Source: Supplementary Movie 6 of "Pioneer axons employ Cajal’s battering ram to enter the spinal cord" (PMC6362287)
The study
The authors film the first (pioneer) sensory axons of dorsal root ganglia (DRG) in living, anaesthetised zebrafish embryos as they grow dorsally towards the dorsal root entry zone (DREZ), the border between the periphery and the spinal cord. They ask how these axons deal with that border and what actin in the growth cone does there.

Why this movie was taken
It is the drug-treatment part of the work. The embryo was put in SU6656 (3 µM), an inhibitor of Src family kinases, from 36 h post fertilization; DMSO-treated animals are the controls, not shown here. Tg(sox10:lifeact-gfp) labels F-actin in sox10-expressing cells, including DRG cells; it is shown in white on black, in a single panel. The red circle, added by the authors, marks the navigating pioneer axon. Confocal z-projections, one every 5 min, excerpted from a 24-h recording begun at 48 h post fertilization; the printed clock runs from 0 to 595 min. No scale bar is visible.

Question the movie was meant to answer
With Src family kinases inhibited, how do the pioneer axon and the actin in its growth cone behave over time, and where does the axon go?

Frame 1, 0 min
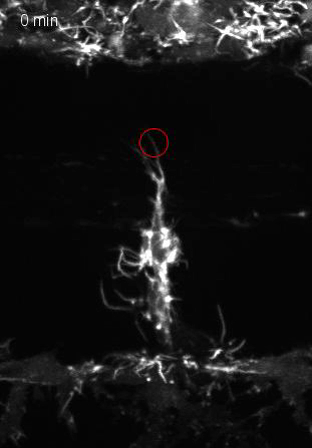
A dorsal root ganglion is sending its first sensory axon dorsally toward the spinal cord. The ganglion contains crest-derived neurons and glia. The pioneer's central process must climb to the DREZ, cross a boundary of basal lamina and glia, and continue inside the cord, opening a route for later axons. Its growth cone normally advances by polymerizing actin into exploratory filopodia and lamellipodia, coupled to adhesions that give traction. In invasive cells, Src family kinases phosphorylate adhesion and actin regulators and promote invadopodia, protrusions that breach matrix. By inhibiting these kinases, the experiment can ask whether the axon needs them to grow, to assemble a concentrated actin structure at the border, or to cross it.

SU6656 has been present for at least 12 hours, yet the pioneer already extends dorsally, so growth this far probably does not need fully active Src family kinases, unless it began before the drug. Lifeact marks strong F-actin around the cell bodies and in curved protrusions from the ganglion, while the axon splits distally into thin, faint processes, the leading one circled. No compact actin focus is evident at that tip, which fits an exploring growth cone; an untreated axon filmed in the same study also has splayed, unfocused F-actin before it stalls at the border. The DREZ itself is unlabelled, so contact with it cannot be judged yet. Labelled cells dorsal and ventral to the ganglion, probably other crest derivatives, also carry actin-rich protrusions.

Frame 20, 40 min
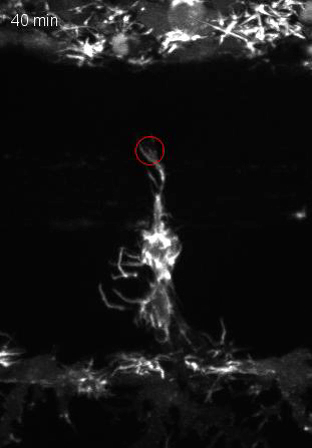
The pioneer growth cone is reshaping without gaining ground. Its tip stays well short of the dorsal cells and even sits slightly closer to the ganglion than at the start, while the thin leading process gives way, mostly after 25 min, to a broader, faint fan of F-actin. The side branch that ran beside it has shortened. Growth cones often pause this way, pulling back some protrusions while spreading others to sample the substrate. The actin machinery for this therefore still works in SU6656, but the Lifeact signal stays diffuse, with no persistent compact focus. Whether the pause reflects contact with the DREZ, weakened adhesion signalling or ordinary exploration cannot be told yet.

Ventrally, the lower ganglion cell redistributes its F-actin. Its scattered cortical spots give way by 10 min to a bright patch on one flank, which fades by 40 min, while short finger-like protrusions and a small actin ring form along its ventral edge. Faint thin processes also become visible beside it, reaching toward the ventral cells. They could be a peripheral axon or glial protrusions. The curved lateral protrusions largely persist, so actin turnover differs among regions of the same ganglion.

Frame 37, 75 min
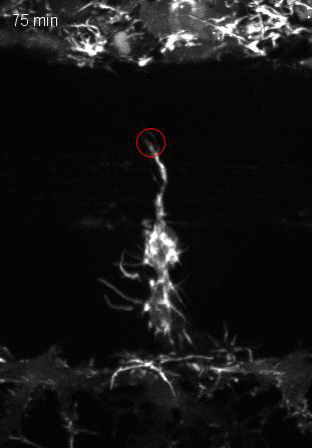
The pioneer recovers the ground it lost while consolidating behind its tip. The growth cone moves dorsally again, mostly between about 45 and 65 min, but this only returns it to about its level at 0 min, so there is no clear net growth yet. Its broad fan narrows into a few faint streaks pointing dorsally. Just behind it, the side branch fades to a thin trace and the distal shaft becomes mainly a single, brighter process. This resembles normal axon building, in which one protrusion is stabilized, probably by microtubule entry and adhesion, while its rivals are withdrawn. The earlier standstill was therefore not a lasting retreat, and the growth cone can still protrude forward in SU6656. F-actin at the tip is still weaker than in the shaft and forms no lasting compact focus; without a DREZ marker, arrival at the border remains unproven.

The lower ganglion cell regains bright cortical F-actin patches, so the loss of its first spots was a fluctuation. Its thin ventral processes persist, and the upper lateral protrusions simplify to mainly one hook. Ventral cells, meanwhile, assemble long, curved actin bundles.

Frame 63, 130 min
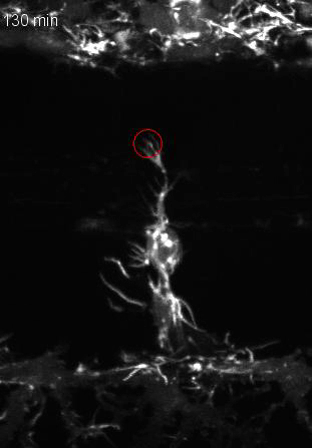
The pioneer has stalled again. Its growth cone keeps reshaping but makes almost no net dorsal progress over 55 min, slipping back slightly until about 110 min and then only recovering that ground. By 130 min it spreads into a splayed set of faint filopodia, still without a lasting compact F-actin focus. SU6656 therefore leaves filopodial exploration intact, while protrusion is not being converted into advance. Weak adhesion or a barrier at the DREZ could explain this, but so could a normal pause.

The consolidation I described at 75 min was temporary: the distal shaft loses its strong Lifeact signal, a thin side process reappears beside it, and by 130 min fine filopodia sprout along the shaft.

The lower ganglion cell's actin shifts from scattered cortical patches into bright bundles on one flank, especially from 110 min, feeding processes that reach toward the ventral cells. Robust actin assembly here argues against general actin failure under the drug.

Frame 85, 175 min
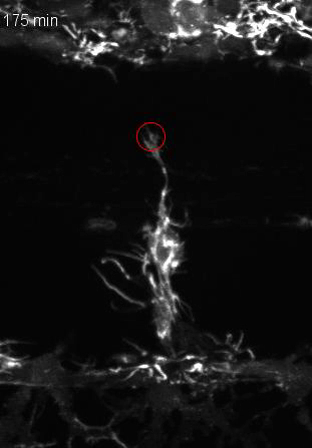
The pioneer axon is creeping forward again, but only slightly. Its growth cone holds its place until about 150 min, steps a short way dorsally by 160 min, then nearly stops. The splayed filopodia draw together into a smaller, faint tuft, and the fine filopodia along the shaft largely disappear, leaving a thin, smoother process. This second round of pruning and small advance suggests slow, intermittent growth rather than complete arrest under SU6656. F-actin at the tip stays diffuse, with no lasting bright focus; whether the DREZ is holding it back is still uncertain.

The ganglion cells remodel more strongly. F-actin in the upper cell shifts from separate patches to a band around a dark centre, probably the nucleus. The lower cell's flank bundles shorten while actin concentrates at its ventral end from about 145 min, and long strands increasingly link the two cells. Actin assembly therefore remains vigorous near the cell bodies, in contrast to the weak signal at the growth cone.

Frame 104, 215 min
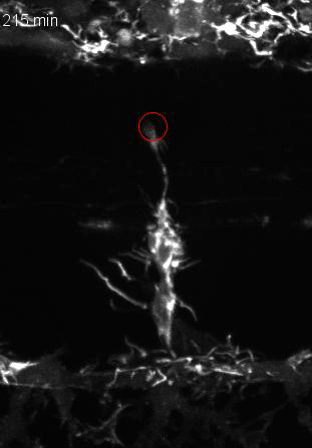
The pioneer axon keeps creeping dorsally in small steps spread across the interval: the growth cone has already edged forward by 190 min, advances only slowly to 210 min, then is marked farther dorsally at 215 min. Its tip swings slightly sideways around 180-190 min, and its separate filopodial streaks merge into a smaller, faint, rounded tip on a thin shaft. Such compaction could precede consolidation or reflect waning exploration. F-actin there remains diffuse, so no invasive-type focus has formed under SU6656, and DREZ contact still cannot be established.

The lower ganglion cell changes more clearly, becoming a smooth spindle. Its ventral actin cap fades by about 200 min, while F-actin gathers along one flank and a tapered ventral process brightens, reaching the ventral cells by 210–215 min. This may be a neuron polarizing a peripheral axon, but a glial cell elongating would look similar. Between the two cells, several strands give way to one bright link, suggesting that contacts or processes are being bundled. Vigorous actin reorganization thus continues near the cell bodies while the pioneer tip stays weakly labelled.

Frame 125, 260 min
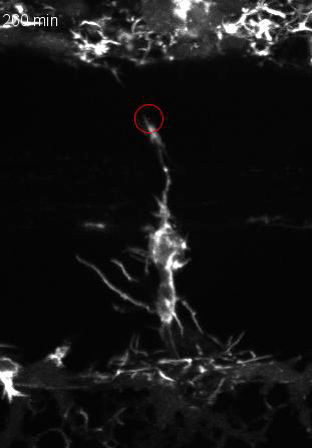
The pioneer axon first slips back, then makes a clear dorsal gain, roughly a third of the upper ganglion cell's width by 260 min. As it slips at 225-230 min, F-actin bunches into a compact patch at the growth cone's base, but this loosens by 235 min as the tip pushes dorsally again, so it behaves as part of a brief withdrawal and not as a stable invasive focus. The rounded tip reopens into a few faint filopodia between about 235 and 250 min, then narrows to a point by 260 min. The compaction at 215 min was therefore temporary and not waning exploration. The growth cone's base brightens again over 250-260 min, this time during advance. The tip still lies short of the dorsal cells.

The lower ganglion cell loses its spindle shape: its body shortens from about 230 min, and several thin ventral processes replace the single taper by 250–260 min. A neighbouring lateral process lengthens toward the ventral cells, mostly by 235 min. This weakens my suggestion of stable polarization into one peripheral axon; the cell may be sampling targets or be glial. Beside the ventral cells, a bright labelled cluster is seen only at 260 min. A passing cell or a local protrusive burst could both explain it.

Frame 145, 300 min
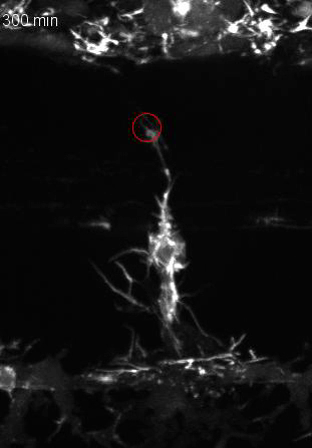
The pioneer axon loses ground: its growth cone holds position until about 280 min, then slips back toward the ganglion, giving up part of its recent gains. The distal axon kinks around 280–285 min before the tip rounds into a small bulb with faint filopodia by 295 min. A bend like this suggests lost tension, as if the tip had let go of its substrate, so weak adhesion under SU6656 is plausible, though ordinary retraction would look similar. F-actin is brightest in the kink; the bulb that follows is rounder but no brighter or more compact than the growth cone's base was before. It forms during withdrawal, so it probably reflects a retracting tip rather than an invasive structure.

The ganglion, by contrast, builds actin-rich spikes at the axon's base and extends an upper lateral process, mainly by 280 min. The longest lateral process shortens, and a thin bridge joins it to its neighbour by 295 min. The bright ventral cluster is gone by 265 min. A dim protrusion of a ventral cell lies at the same place but was already there before the cluster, so it cannot tell whether that brief signal was a local burst or a passing cell.

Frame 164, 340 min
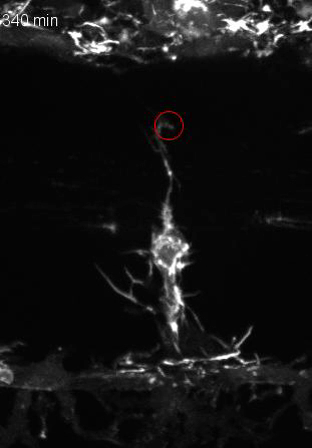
The pioneer axon changes direction more than it advances. Its growth cone recovers a little dorsal ground by about 310 min, then swings sideways along the body axis. The retraction bulb disperses into faint filopodia by 320 min, and by 335-340 min the tip bends into a small hook, while thin streaks still mark its earlier heading. The distal axon is thus re-exploring, so the 300 min withdrawal was not collapse. Turning sideways would fit an axon deflected at the DREZ instead of breaching it, but with that border unlabelled and the hook only minutes old, a temporary filopodial probe is equally possible. F-actin in the hook stays weak, with no lasting invasive-type focus.

The ganglion withdraws protrusions: spikes at the axon's base largely disappear, the upper lateral process shortens, mostly after 325 min, and a ventral process retreats from the ventral cells by 320 min. Meanwhile the lower cell concentrates F-actin at its ventral end from 325 min, so actin assembly near the cell bodies remains locally vigorous in SU6656.

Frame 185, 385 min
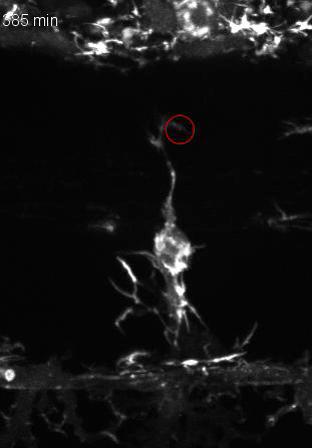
The pioneer axon withdraws its first sideways hook and then turns the same way again. The hook fades between 345 and 350 min, and as it pulls in, F-actin gathers into a small bright focus at the tip at 355-360 min, weaker at 365 min and dispersed by 370 min, without clear dorsal advance. Fine filopodia reach out to the same side from about 365 min, and the tip then extends along the body axis, dipping slightly ventrally by 385 min. The first hook was therefore a temporary probe, but its repetition makes deflection at the DREZ more plausible, though the border is still unlabelled. The focus shows that actin can concentrate at the tip in SU6656, yet it lasts only about 10-15 min, against about 40 min for the concentrates of invading pioneers (PMC6996490). Because it forms as the hook withdraws, it may be a failed invasive structure or simply actin gathered by retraction. A second F-actin patch forms on the shaft below the bend from about 370-375 min, probably a side protrusion competing with the tip.

In the ganglion, the lower cell's ventral actin cap fades by about 370 min. Among the lateral processes, one branch brightens, the longest shortens, and a new curved one grows ventrally from about 370 min, so remodelling there stays active.

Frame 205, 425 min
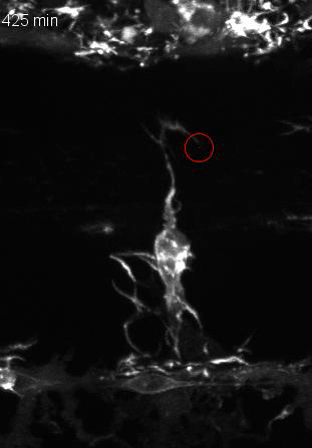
The pioneer axon is building on its sideways turn and now grows back toward ventral territory. Its tip moves steadily farther along the body axis until about 400 min, then more slowly, with another outward and ventral step by 425 min. The segment behind it brightens from about 405 min into a continuous process, suggesting that the turn is being consolidated. A course along the body axis does not by itself exclude entry, because axons that have entered the cord also run this way; but an untreated axon in the same study first holds a large actin concentrate and then branches in both directions, whereas this one extends to one side only and dips ventrally. That favours deflection at the DREZ or misguidance, although the border is unlabelled. The tip remains faint and forms no compact F-actin focus, so elongation continues in SU6656 without a visible invasive structure. The F-actin patch below the bend becomes a thin filopodium pointing the opposite way, supporting a side protrusion that still explores.

In the ganglion, the new curved lateral process lengthens steadily, reaching close to the ventral cells by 420 min. The lower cell's flank bundle extends ventrally until about 405 min, then dims as a neighbouring process thickens, so actin seems to be redistributed among competing protrusions.

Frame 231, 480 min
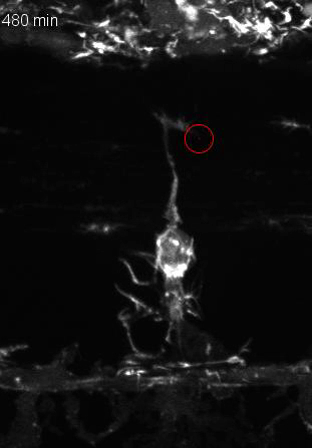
The pioneer axon stays on its sideways, ventrally dipping course but stops making headway. Its tip hovers in one area, probes slightly farther by 470 min, then draws back by 480 min. The opposing filopodium below the bend is withdrawn by about 445-450 min, and another thin side process appears near 450 min and is gone by 470 min. Meanwhile a small fan of filopodia opens at the bend itself, so the axon is still sampling dorsally without following these probes. No lasting compact F-actin focus forms at the tip, and the partial retreat means the turn is less consolidated than I suggested at 425 min.

In the ganglion, an F-actin band crosses the upper cell until about 460 min, then gives way to a bright cap at its border with the lower cell by 475-480 min, perhaps a shifting contact between them. The lower cell shortens, its ventral process dims from about 460 min, and short filopodia replace its long flank process. It may be losing traction or re-sampling.

Two ventral cells divide. One, rounded at 430 min, pinches in two at 435 min across a bright F-actin constriction, which still marks the junction at 440 min; a second, rounded at 435-445 min, is a pair by 450 min. They are perhaps Schwann-lineage cells, and their actin-driven cytokinesis evidently proceeds in SU6656.

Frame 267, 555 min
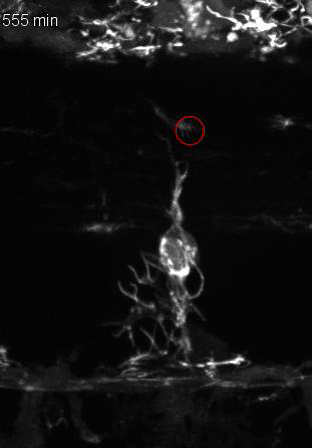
The pioneer axon still shows no entry into the cord and now gives up part of its sideways course. Its tip brightens and pushes outward again at about 490-505 min, holds there to about 525 min, then draws back toward the bend by 540-555 min. Thin filopodia lengthen dorsally from the bend at about 505-515 min, shorten, and lengthen again by 550 min, but the axon does not follow them. The distal shaft loses most of its Lifeact signal by 555 min, while the shaft nearer the ganglion stays bright and forks. F-actin loss alone does not mean the axon has broken, because microtubules are unlabelled, but probing without invasion or a lasting actin focus fits impaired entry under SU6656.

The lower ganglion cell re-extends ventrally: a thin process is clearer by 490 min, thickens by 510-515 min and reaches the ventral cells by about 540 min. Its earlier shortening was therefore probably re-sampling rather than lasting loss of traction. Lateral processes branch into a network, and a curved process arches along the opposite flank by 530 min, showing that protrusion and branching remain vigorous near the cell bodies.

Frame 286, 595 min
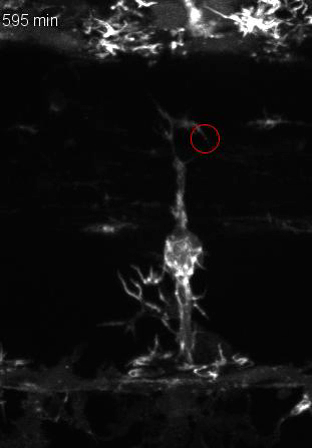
The pioneer axon ends the movie with no visible entry into the cord, once more extending sideways and ventrally. After little movement until about 565 min, its tip pushes outward as a thin process through 595 min, reversing the recent retreat and ending about as far from the bend as it has reached. The dorsal filopodia at the bend shrink by 575-580 min, and one reappears by 590 min, again without the axon following. The distal shaft regains some Lifeact signal, so its earlier dimming was probably not a break. Across the recording, growth and exploration persist in SU6656 while no lasting actin focus or entry appears. By contrast, an untreated axon in the same study holds a large, saturated concentrate for hours before branching both ways along the body axis. This fits Src family kinases helping to stabilize invasive actin at the DREZ, and later work describes Src as required for pioneer entry (PMC9207214), but here the border is unlabelled, this is one axon, and the drug reaches surrounding cells too.

The lower ganglion cell consolidates into a straight column with F-actin along both edges, mostly after 575 min, still reaching the ventral cells. The lower lateral branches thin out and the arched process breaks down by 595 min, suggesting that competing protrusions are pruned as this route stabilizes.

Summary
A DRG pioneer axon advances when growth-cone F-actin drives exploratory protrusions and adhesion turns them into traction; entering the cord also requires crossing the DREZ. Here, with Src family kinases inhibited, the axon already extended dorsally at 0 min, fell back slightly by 40 min, only regained its starting level by 75 min, stalled to 150 min, then crept dorsally until about 260 min. Its filopodia repeatedly splayed and regrouped, but Lifeact at the tip stayed mostly faint and diffuse, apart from a patch at the growth cone's base during a slip at 225-230 min. The tip slipped back as a small bulb at 300 min and hooked sideways by 335-340 min. As that hook withdrew, F-actin gathered briefly at 355-360 min and dispersed by 370 min. The axon then turned the same way again, growing along the body axis and ventrally (370-425 min), partly retracted (540-555 min) and re-extended by 595 min, with filopodia still probing dorsally from the bend. Meanwhile the ganglion cells kept remodelling strongly, two ventral cells divided (435 and 450 min), and the lower cell reached the ventral cells, ending as an actin-edged column.

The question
Partly answered. With Src family kinases inhibited, the pioneer keeps growing and exploring, but its growth-cone F-actin forms no lasting compact focus, and the axon turns sideways and ventrally without visible entry into the cord. The 130 min frame shows active filopodia with diffuse actin; 300 min shows a bulb formed during retraction; 425 and 595 min show the bent course. The focus at 355-360 min is the main exception, small and gone in about 15 min. An untreated axon in the same study also explores with splayed actin at first, but then holds a large, saturated concentrate for about five hours and branches both ways along the body axis, so the missing steps here are the lasting concentrate and the paired branches, not exploration. The movie alone cannot show that the kinases are required for entry: the DREZ is unlabelled, this is one axon, the drug reaches every cell, and the recording's remaining hours are not shown. Later work describes Src as required for pioneer entry (PMC9207214).

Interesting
First, the actin focus at 355-360 min disperses without clear advance. Src family kinases may be needed to stabilize such foci rather than start them. In injured, regenerating pioneers treated with paclitaxel, adding SU6656 left the number and onset of actin accumulations without detectable change but kept them short-lived (PMC6996490), which agrees. Confidence is low to moderate, because this is one event and it coincides with withdrawal of the hook; faster imaging of Lifeact with cortactin, comparing focus lifetimes in drug and DMSO, would test it.

Second, the bend forms where that focus appeared and stays at nearly the same dorsal level to 595 min while the tip beyond it extends and retracts and dorsal filopodia come and go. The bend may be anchored at the DREZ. The persistence is fairly clear, the anchoring a guess; labelling basal lamina and border glia, or laser-cutting the distal segment to see whether the bend holds, would test it.

Third, the lower ganglion cell repeatedly withdraws and regrows its ventral process, reaching the ventral cells at 210-215 min and again by 540 min. Ventral growth may depend less on Src family kinases than central entry. Confidence is low, since the cell could be neuron or glia; neuronal and glial reporters, with kinase inhibition restricted to neurons, would separate these.

